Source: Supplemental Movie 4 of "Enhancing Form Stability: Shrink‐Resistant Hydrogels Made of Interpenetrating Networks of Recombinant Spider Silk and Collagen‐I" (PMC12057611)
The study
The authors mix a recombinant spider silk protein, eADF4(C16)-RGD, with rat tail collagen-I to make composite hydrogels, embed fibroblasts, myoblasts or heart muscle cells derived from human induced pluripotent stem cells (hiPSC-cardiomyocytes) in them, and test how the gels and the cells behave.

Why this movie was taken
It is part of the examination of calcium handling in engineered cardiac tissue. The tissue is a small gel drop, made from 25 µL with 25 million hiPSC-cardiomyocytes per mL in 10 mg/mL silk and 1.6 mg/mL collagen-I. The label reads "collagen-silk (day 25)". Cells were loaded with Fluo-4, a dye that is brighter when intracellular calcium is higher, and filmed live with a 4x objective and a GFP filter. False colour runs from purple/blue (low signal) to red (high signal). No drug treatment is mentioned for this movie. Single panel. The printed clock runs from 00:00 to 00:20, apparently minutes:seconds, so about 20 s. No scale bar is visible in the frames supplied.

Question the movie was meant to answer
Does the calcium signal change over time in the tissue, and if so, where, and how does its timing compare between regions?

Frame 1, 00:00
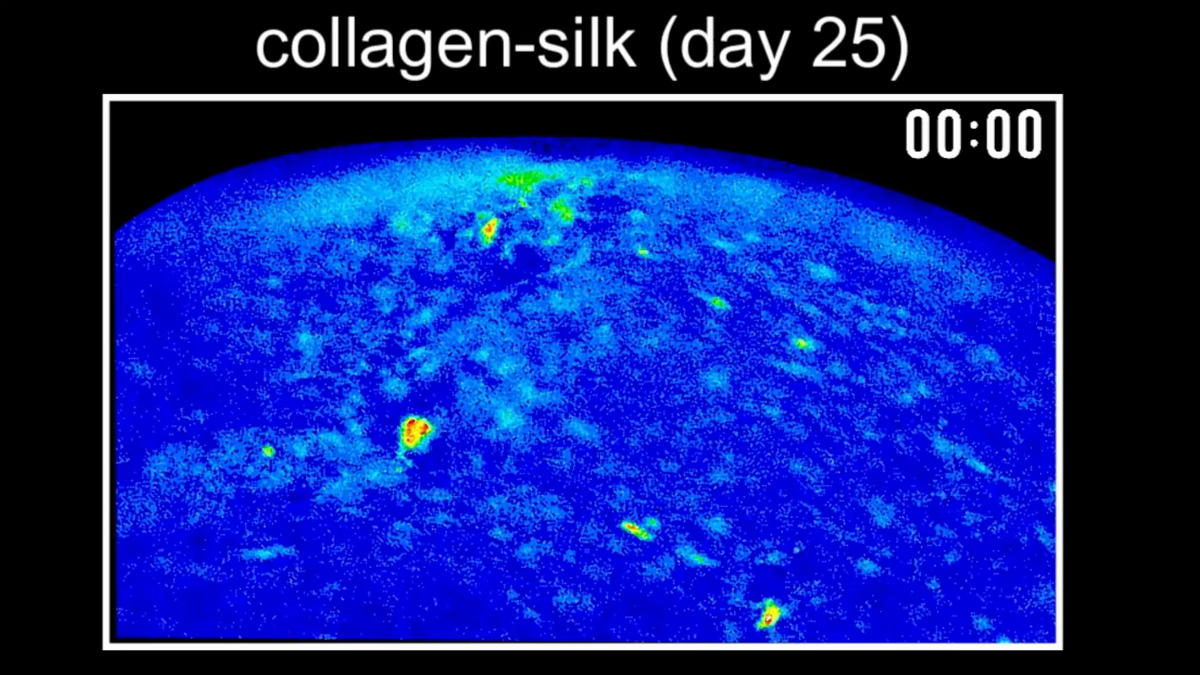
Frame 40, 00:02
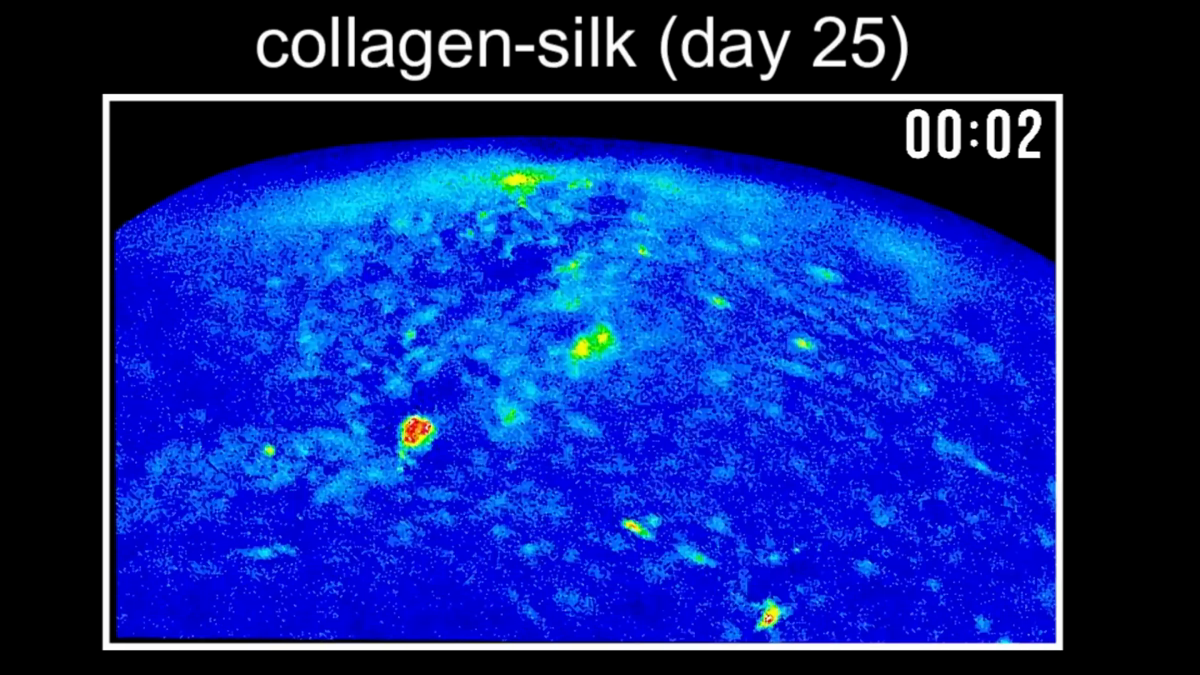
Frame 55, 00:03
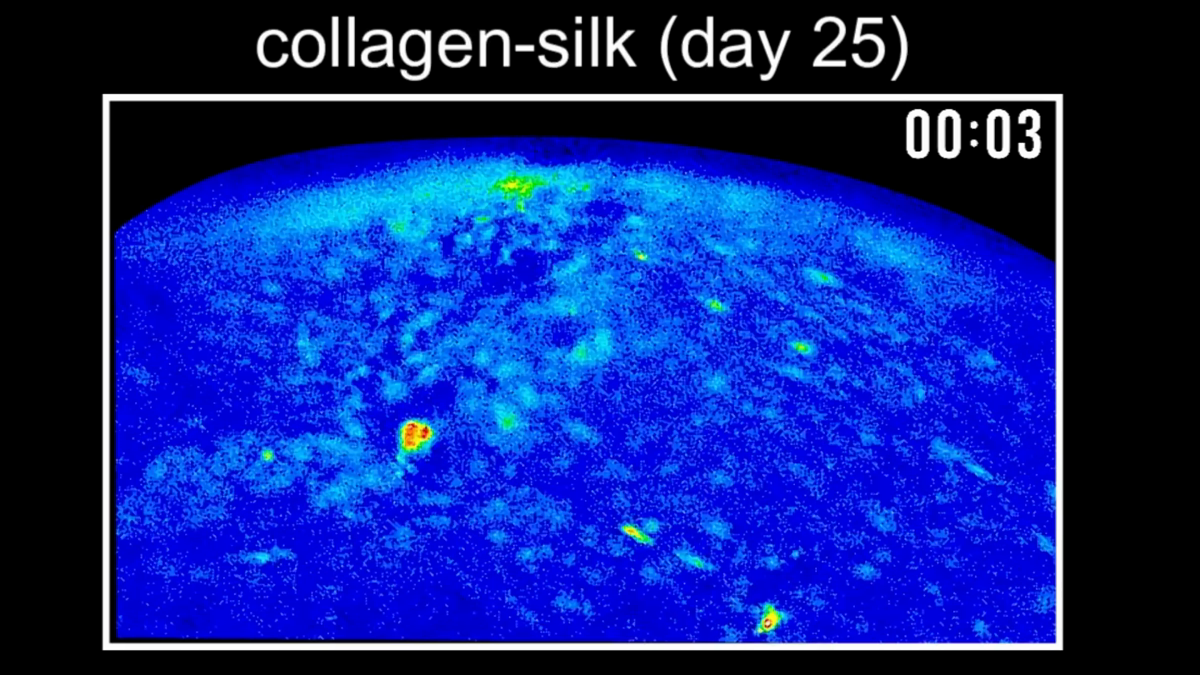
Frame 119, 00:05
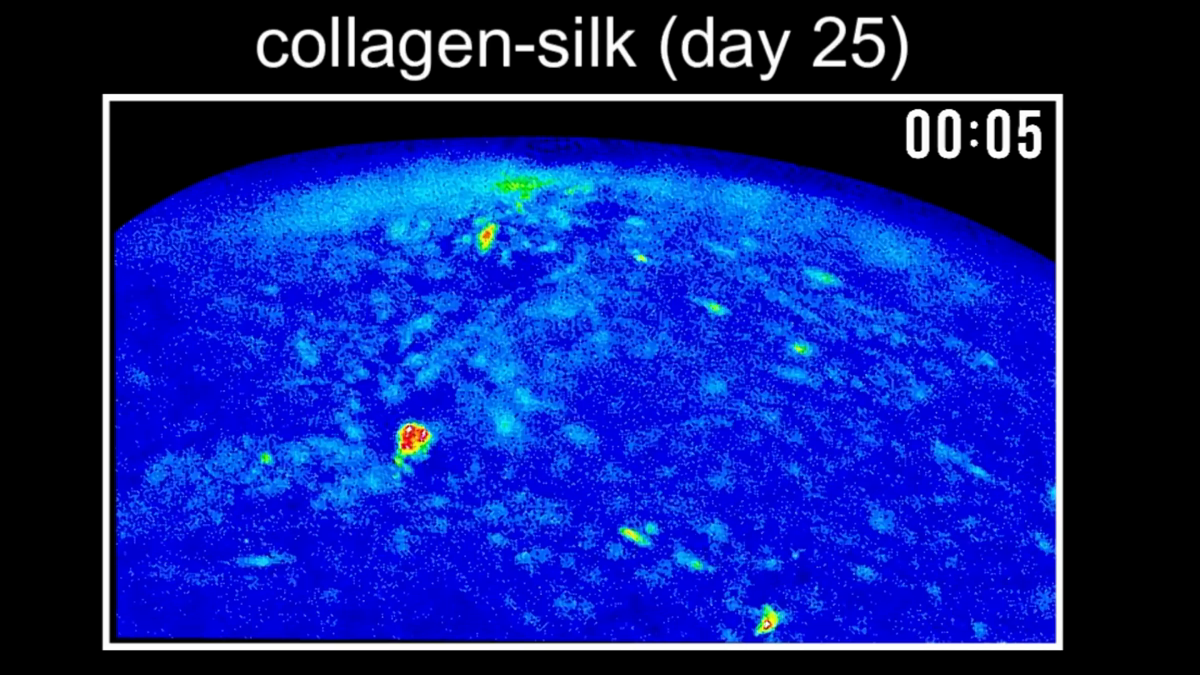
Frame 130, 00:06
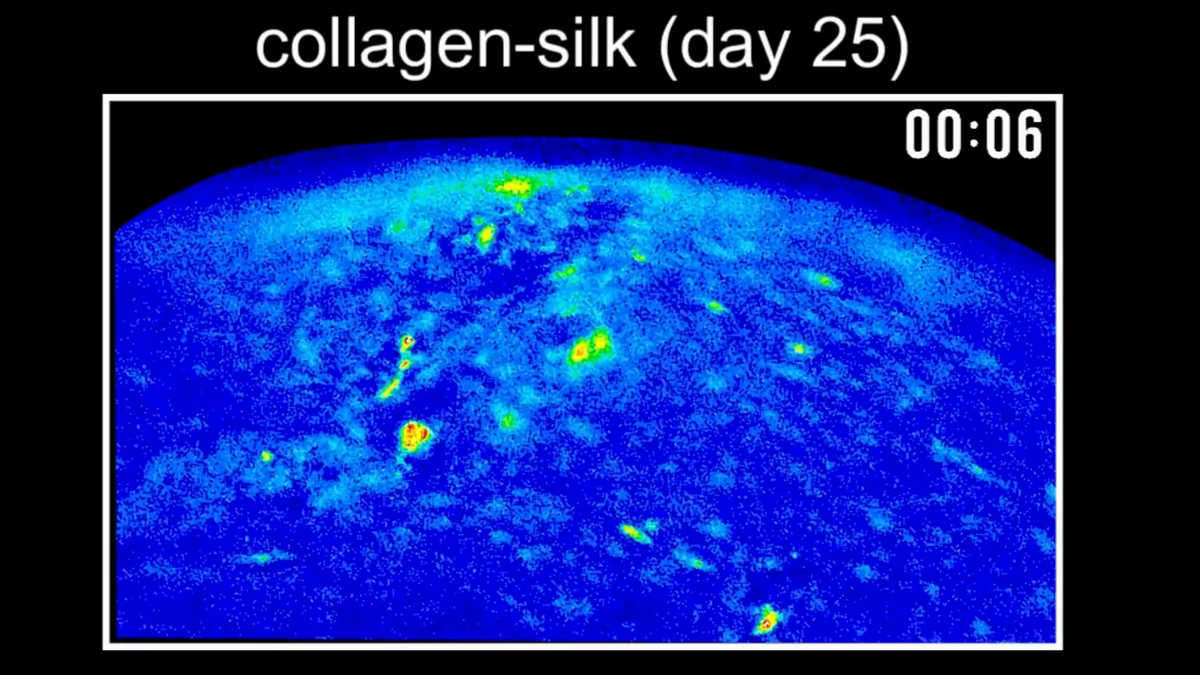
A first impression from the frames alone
The thin chain follows the chain-side group in four successive cycles, then the order reverses. The notes compare the chain with the central pair and the deep cluster, but not with the chain-side group. In the frames each of these two sites fires once per cycle, five times, at about 4-5 s. The chain-side group is already high at frame 1 and the chain is lit by frame 15. The group is high at frames 114-119 and the chain by 128. The group is high at 233-241 and the chain at 256. The group is high at 355 and the chain at 369. In the fifth cycle the chain is lit at 468, while the group becomes high only by 482. A 1:1 sequence with a lag of roughly half to under one second looks like slow or delayed coupling (inference). The final reversal shows that the group is not required. Two oscillators with nearly equal periods that pass through each other would also fit, because the chain's intervals seem to shorten (inference). A distant pair of sites locked for several cycles would matter in a tissue otherwise read as fully independent pacemakers.

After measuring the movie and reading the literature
Two heart-cell islets briefly beat in order
Two small islets of lab-grown heart cells flashed with calcium in the same order for four beats and then swapped order, which fits two separate pacemakers with nearly equal periods better than one driving the other, although five beats cannot rule out weak coupling.

What could not be tested comes first: with five beats and no pacing, ablation or longer recording, coupling between these sites can be neither proved nor excluded.

In this silk-collagen heart tissue, a small group of cells just inside the margin and a thin chain about 160 pixels away flash with calcium. The first reader saw the chain follow the group four times and then precede it. That is correct. With repeated frames removed, drift corrected and false colour inverted, both sites give clean transients. The chain follows by about 0.9 s (extrapolated), 0.57, 0.67 and 0.43 s, then leads by 0.82 s: 4 of 5 beats one way, 1 of 5 the other. Threshold does not alter the order, and frame loss does not explain the reversal.

The idea that one site drives the other is not supported. The lag is not fixed, and the chain's intervals do not copy the group's: copying predicts them worse than the chain's own mean. Between the sites, no pixel responds to all four measured group beats above the level of random times, while the group itself rises forty times more. The lags far exceed the millisecond delays published for fibroblast-bridged cells. Three other sites in the field keep different rates. Two separate pacemakers with similar periods, starting close in phase, is the simplest reading.

Several measurements go against it. Simulated independent sites give such a run in only about 1-4% for this pair and 5% for any pair of five, although that test was chosen after the fact. The reversal was a jump, not drift: the trend predicts +0.28 s. In the first three cycles the chain shortens its interval after a long lag, as attraction would, but this fails in the fourth. The early beat followed a deep-cluster beat by 0.73 s and a 2-pixel tissue jump by 0.4 s; neither is a consistent trigger.

The paper does not report this pair. It states that calcium peaks were synchronous. Its three plotted regions avoid these islets, and its 2.5 s rhythm differs from the 3.5 s tissue beat in this clip. The movie shows a broad synchronous domain beside islets on other rhythms, so in this one field the statement does not cover every active site. The other movies opened are brightfield, so repetition is untestable. The nearest opened paper already describes cardiomyocytes beating independently and losing and regaining synchrony; only this instance is new.

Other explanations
(a) Group drives chain by slow conduction: 0.04. For: 4 of 5 beats in order. Against: 1 of 5 reversed, variable lag, silent gap. Published delays are under 0.1 ms for direct contact and 0.7-11 ms through one or two fibroblasts (PMC3123623), against 400-900 ms here.
(b) Weak attraction with a slip: 0.12. For: the low simulated chance of such a run and r = -0.83 over three cycles. Against: that relation vanishes with the fourth, and cross-validated prediction is worse.
(c) Deep cluster triggers chain: 0.03. For: 3 of 4 chain beats tested follow a deep beat by 0.53-0.73 s, including the early one. Against: at 14.42 s the latency is 1.93 s, for the first beat about 1.1 s (extrapolated); circular shift P = 0.12.
(d) Tissue jump evoked the early beat (concerns that beat only, so it is not exclusive of the others): about 0.1. For: about 2 px local shift at 17.84 s, 0.4 s earlier. Against: 1 of 3 jumps only; those at 2.16 and 7.16 s had no chain beat after them, though earlier in the cycle. The group's quadrant moved too, and the group did not fire until 19.04 s.
(e) Artefact: about 0.01.

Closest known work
Nearest: PMC3123623 (passages read). Isolated cardiomyocytes beat independently; fibroblast-bridged pairs synchronise with millisecond delays and lose and regain synchrony. Same: two sites in and out of step. Differs: designed on-chip pairs with a known bridge. 
PMC8178324 (passages read): two hES-cardiomyocyte clusters with separate intervals before contact and after cutting. Same: separate clusters keep own rates. Differs: moved by hand, no gel. 
PMC12900431 (passages read): phase resetting of hiPSC-CM spheroids and parasystole. Same: interacting or competing oscillators. Differs: optogenetic pulses. 
PMC13271624 (passages read): connexin vesicles and hiPSC-CM synchrony; nothing on islet pairs in what I read. 
PMC9541716 and PMC7260369: search openings only. 
Left as new: only this one instance in a silk-collagen gel.

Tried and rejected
Repeated or dropped frames: repeats are regular; no shared short interval. 
Threshold choice: order unchanged. 
Drift and motion: corrected before tracing. 
Visible bridge: none in the corridor; both end sites detected. Single stations on the straight path reach up to about 5-6 units on one beat, not repeatedly. 
Deep cluster as driver: P = 0.12. The group-triggered map also lights the deep cluster, because two group beats coincide with deep beats (4.24/4.19, 9.07/9.21 s); the others do not. 
Phase concentration: chain-in-group R = 0.75 (n = 5); group-in-chain R = 0.99 (n = 3) looks locked but omits the last group beat. 
Phase-dependent interval model: worse than the mean. 
First reader's 'intervals seem to shorten': not steady (4.6, 4.9, 4.7, 3.8 s).

